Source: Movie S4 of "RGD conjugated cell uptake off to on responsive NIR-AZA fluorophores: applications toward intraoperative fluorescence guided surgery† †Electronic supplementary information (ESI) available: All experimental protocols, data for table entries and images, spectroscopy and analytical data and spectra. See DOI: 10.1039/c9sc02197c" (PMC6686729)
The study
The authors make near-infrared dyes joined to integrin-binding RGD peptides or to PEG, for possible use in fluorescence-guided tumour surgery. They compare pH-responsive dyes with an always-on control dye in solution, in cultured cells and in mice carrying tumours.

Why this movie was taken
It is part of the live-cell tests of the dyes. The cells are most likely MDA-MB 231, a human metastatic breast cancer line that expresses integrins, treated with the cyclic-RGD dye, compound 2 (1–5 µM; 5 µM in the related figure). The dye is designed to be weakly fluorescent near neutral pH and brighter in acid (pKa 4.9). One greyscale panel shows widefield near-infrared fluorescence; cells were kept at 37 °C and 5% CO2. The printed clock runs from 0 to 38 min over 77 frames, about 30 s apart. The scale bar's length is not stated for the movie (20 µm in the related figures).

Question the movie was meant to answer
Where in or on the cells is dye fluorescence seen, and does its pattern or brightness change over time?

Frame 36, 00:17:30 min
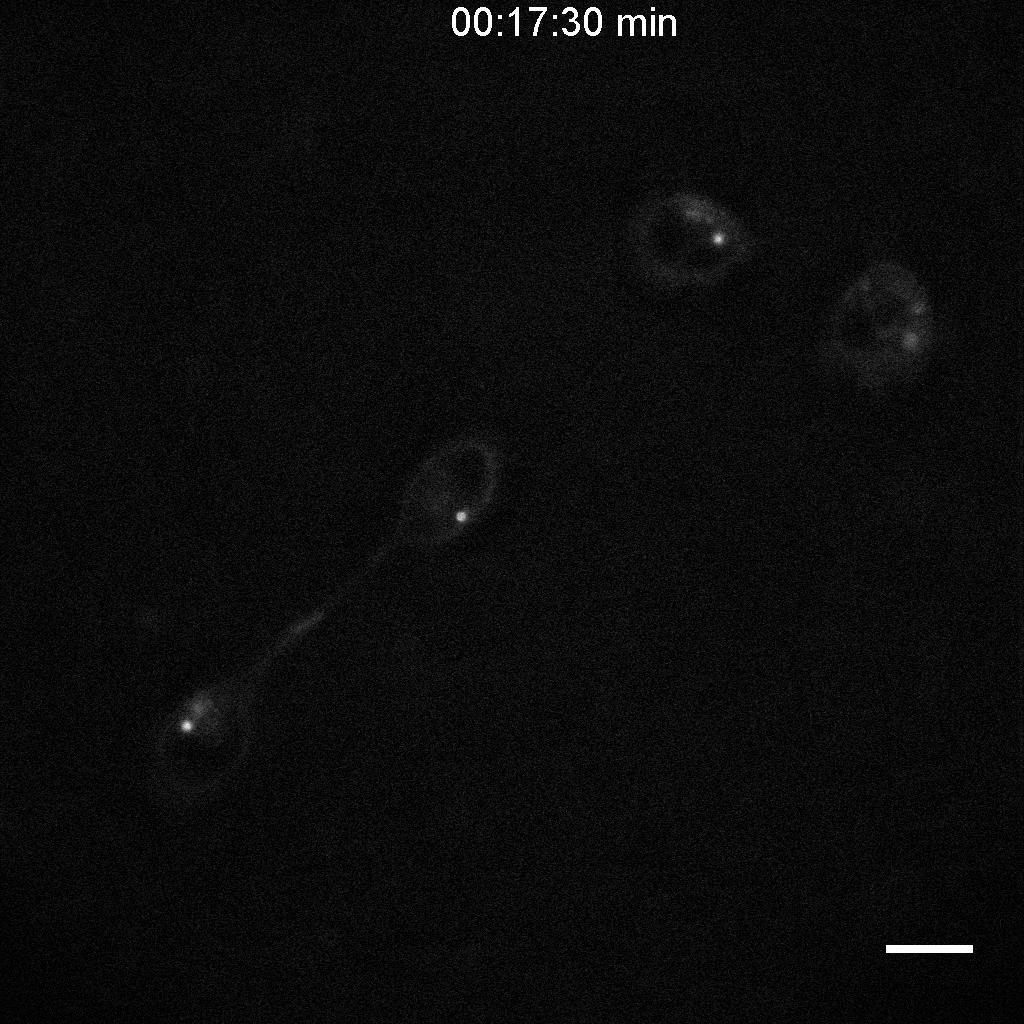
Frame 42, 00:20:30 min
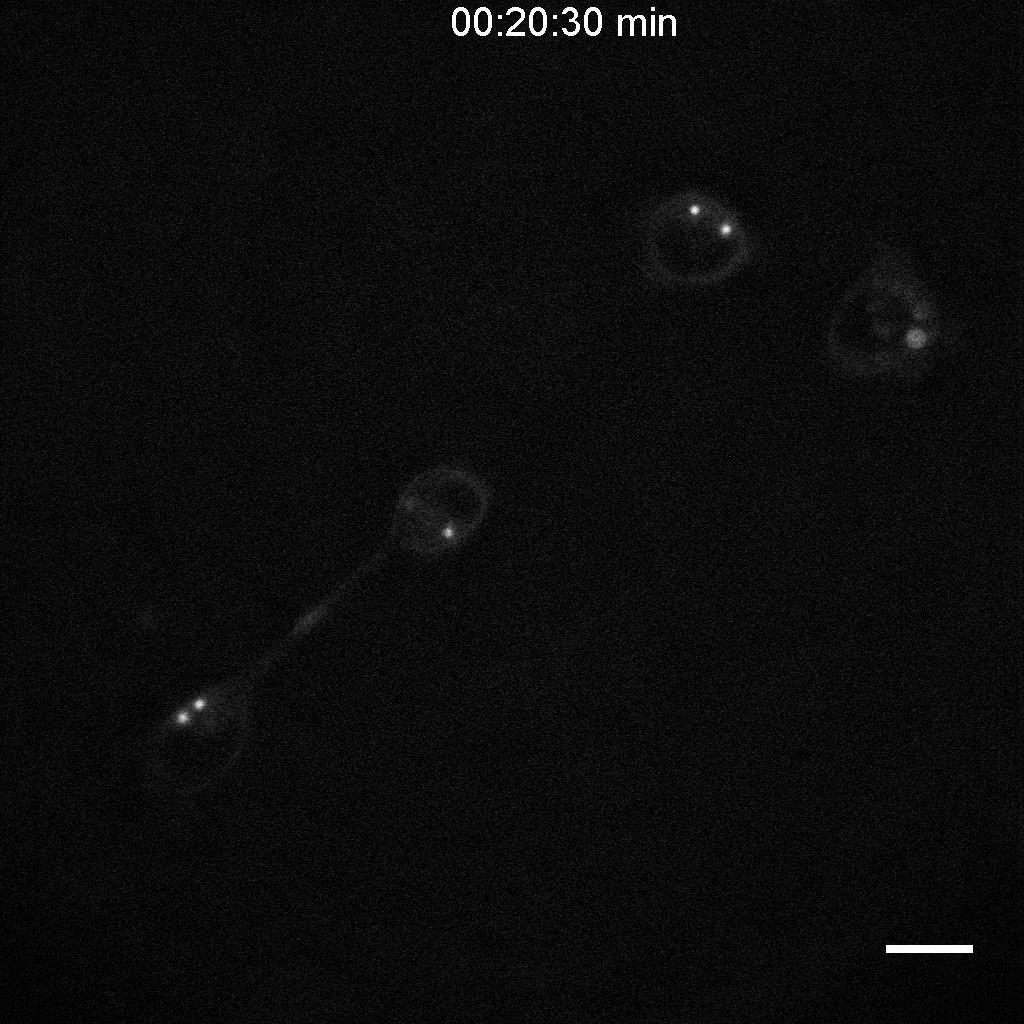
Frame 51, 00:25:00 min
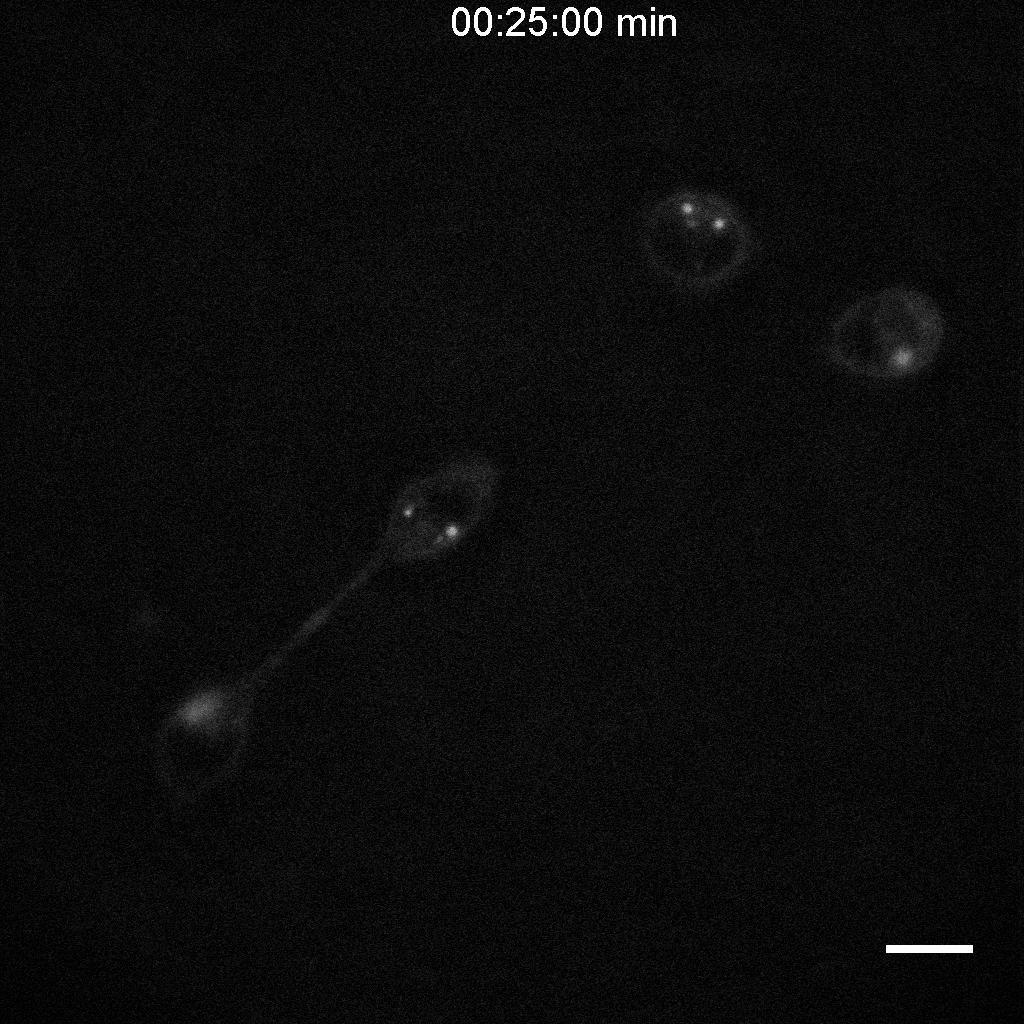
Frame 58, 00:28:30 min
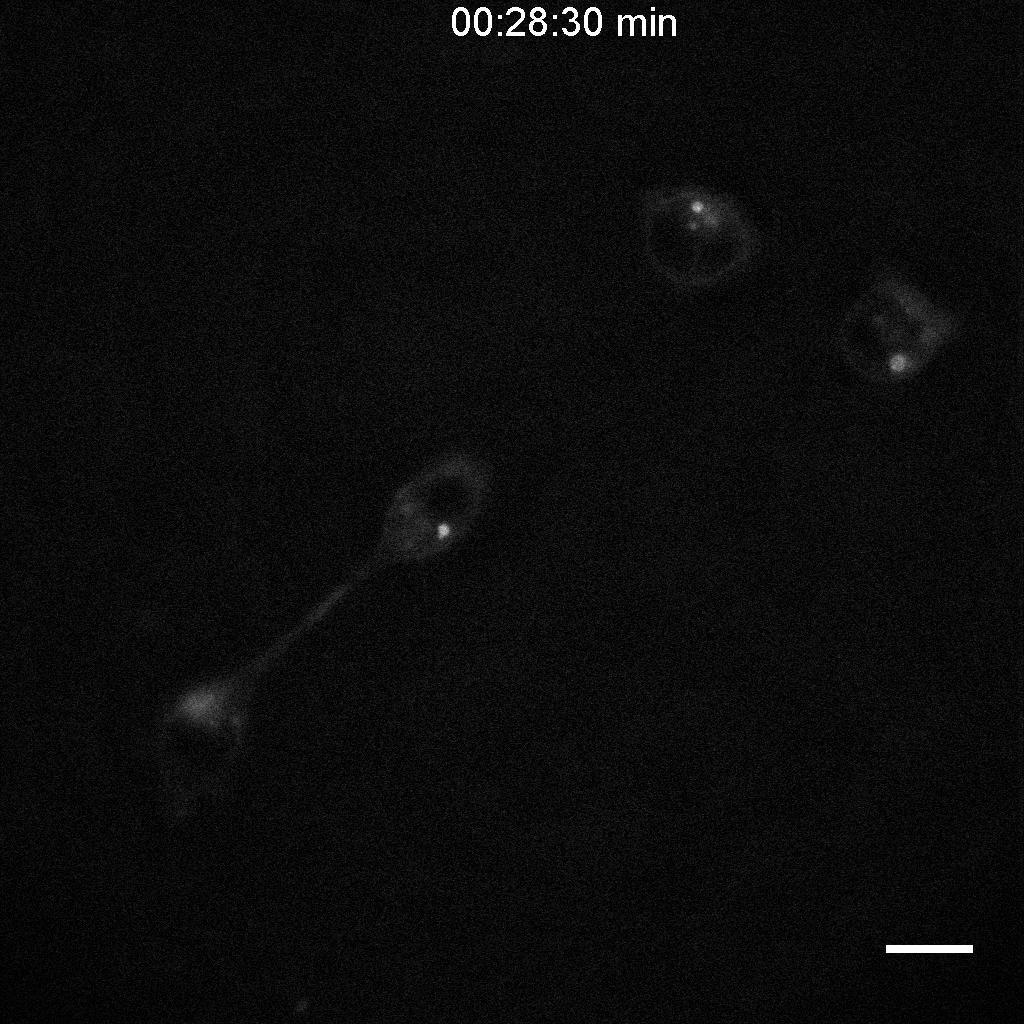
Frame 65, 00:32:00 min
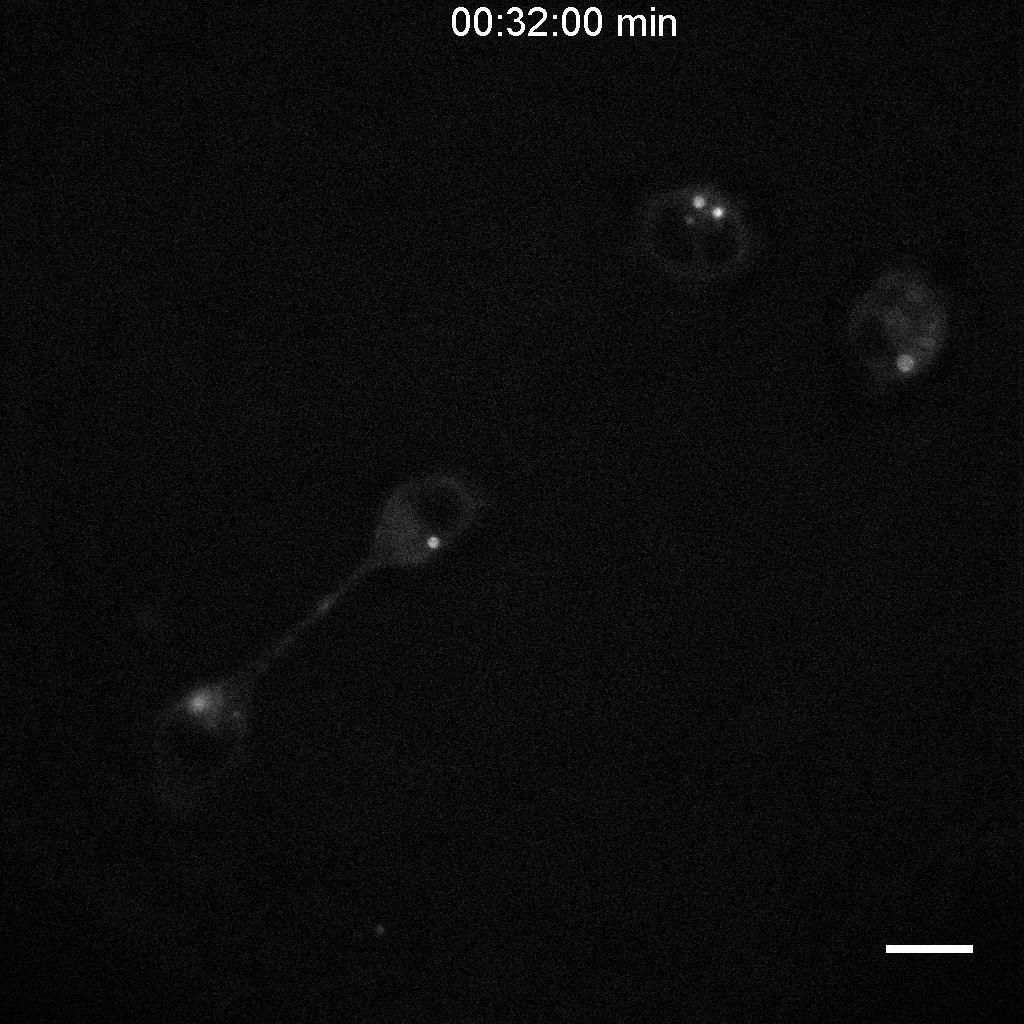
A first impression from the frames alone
An evenly filled disc, wider than other bright compartments, arises where a diffuse patch lay and persists for about 17 min. Seen: a diffuse band lies along this side from about 6 min, a compact spot is visible there at 17-17.5 min, and a uniform, sharp-edged disc about 4-5 µm wide is present at 18 min (bar taken as 20 µm). It later measures 3-4 µm, blurs and resharpens, then fades after about 35 min. A sharp-edged, evenly filled profile differs from the other cells' compact spots. Known: macropinosomes and enlarged late endosomes reach this size, and large acidic vesicles are reported for this line and named in the authors' title for this movie. Inference: a macropinosome from a ruffling margin, or homotypic fusion, could explain it and would mean a non-receptor route for an RGD dye. An ideal defocused point can also look disc-like.

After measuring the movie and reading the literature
One large dye-filled vesicle in one cancer cell
One of four breast cancer cells shows an unusually large, round, evenly dye-filled compartment about 4.5 µm across for about 16 minutes; it is most likely one of the large acidic vesicles the authors made this movie to show, and whether it truly formed and was lost or only moved through focus cannot be settled.

What cannot be tested comes first: there is no z-stack, marker, pH calibration or measured point-spread function for this field, so the vesicle's origin, acidity and fate are untested. The evidence is one vesicle in one of four cells.

That vesicle is real. In the rightmost cell a round, unsaturated, evenly filled profile is compact from 18:00 to 34:30 (frames 37-70), about 4.7 µm across at first. It is wider than in-focus spots in all three other cells. Its even filling is not special, since spots in all three others can be fitted as filled discs too.

Could it be a small spot out of focus, the first reader's refuter? With a calculated point-spread function for the 60x/1.42 widefield microscope, a filled sphere of radius 2.4 µm fits (chi-square 8), a flattened disc nearly as well (12-14), but defocused small spheres (98 or more) and a dye-coated shell (55 or more) do not. A comparison with the authors' z-stacks did not discriminate, because the vesicle itself failed the criterion. The claim therefore rests on a model, at about 85%.

Birth and loss are less clear. Before 18:00 a blurred patch lies in the same place and the cell's other details refocus as the disc appears. Light rises by about 9k near the centre but only about 3k within 8 µm, which favours focusing. Whole-cell light, however, changes by -0.7k to +13k with errors of 6-7k, so brightening remains possible. At the loss, whole-cell light falls by 10-18k in six of six measures, while two other cells brighten; the earlier blurred frames show little such fall. That speaks against focus alone, although background fluctuation is 9-11k. I put focus at 60% for onset and 50% for loss. Shrinkage is slight at most.

Movie S3, with an always-on dye, shows a filled disc of about 3.1 µm that persists and then goes: one clear counterpart in five movies opened. Neither the pH switch nor this cyclic RGD conjugate is needed to see such a vesicle.

The source paper already states that this movie and S3 show two vesicle sizes, lysosomes and larger 'large acidic vesicles', and titles both accordingly. Its figures are snapshots without size or time course. The same group later reported LAV labelling in this line and could not distinguish uptake routes. Macropinosome shrinkage with dye concentration is known in macrophages. Entry by macropinocytosis, fusion or a non-receptor route is inference. What is left as new is one vesicle's size and time course: an ordinary example of a class the authors named.

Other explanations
1. Small punctum defocused into a disc. For: integrated flux (about 20k) is like that of compact spots in other cells (15-22k); it blurs and resharpens. Against: edge and profile fit; near-constant width over frames 37-43. About 9%.
2. Newly formed macropinosome from a ruffling margin. For: size, margin-side position, possible slight shrinkage. Against: no cup, ruffle or inward travel resolved; a diffuse bright patch lay there from about frame 10. Not separable from an old endolysosome without markers. About 20% as origin (overlaps the main reading).
3. Homotypic fusion. For: a smaller neighbour lies above (frames 34-48). Against: it is still visible after the disc appears; no merger seen. About 7%.
4. Acid switch-on at about 18:00. For: r=13 px flux rises by about half; whole-cell rise of up to 13k is compatible with it. Against: r=36 px flux rises only about 3k where about 9k would be expected; cell detail refocuses at the same time. About 20% for the onset.
5. True loss of dye at 35-36 min (emptying, fission, de-acidification). For: whole-cell drop in 6 of 6 measures. Against: drop lies at or near the edge of the null range; at frame 71 a blurred patch remains in place. About 40% for the loss.
6. Saturation or display artefact: no saturated pixels. About 1%.

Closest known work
PMC6686729 (opened, source): reports larger LAVs in this movie; no size, origin or dynamics. This is the nearest. What is left as new: one vesicle's size and time course, n = 1.
PMC11174088 (opened, passages): same group; RGD/RAD/PEG NIR-AZA dyes in MDA-MB-231; LAV accumulation, and peptide and PEG uptake so similar that routes 'could not be distinguished'. Differs: confocal, dual emission, hours.
PMC4773516 (opened, passages): parent PEG dye in the LAMP1-bounded lumen of about 1 µm HeLa lysosomes. Differs: size, cell line.
PMC9203271 (opened, passages): macrophage macropinosomes shrink to about 20% volume in 10 min while dye concentrates. Differs: shrinkage here is far smaller and near fit error.
PMC9630563 (search result only): review of macropinosome resolution.

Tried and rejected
My first claim that whole-cell light is unchanged at loss did not hold with cell-following apertures and is withdrawn. The z-stack edge comparison is not used as support because the vesicle itself fails that criterion. Flat-disc R shrinkage: edge blur and R trade off; sphere fits leave only slight shrinkage. First simulation had an FFT-centring error; redone in a check. Floating particle as PSF standard: irregular, fades into noise. Automatic disc search found the main disc but missed S3's. Searches did not find the original LAV paper, ref. 29.

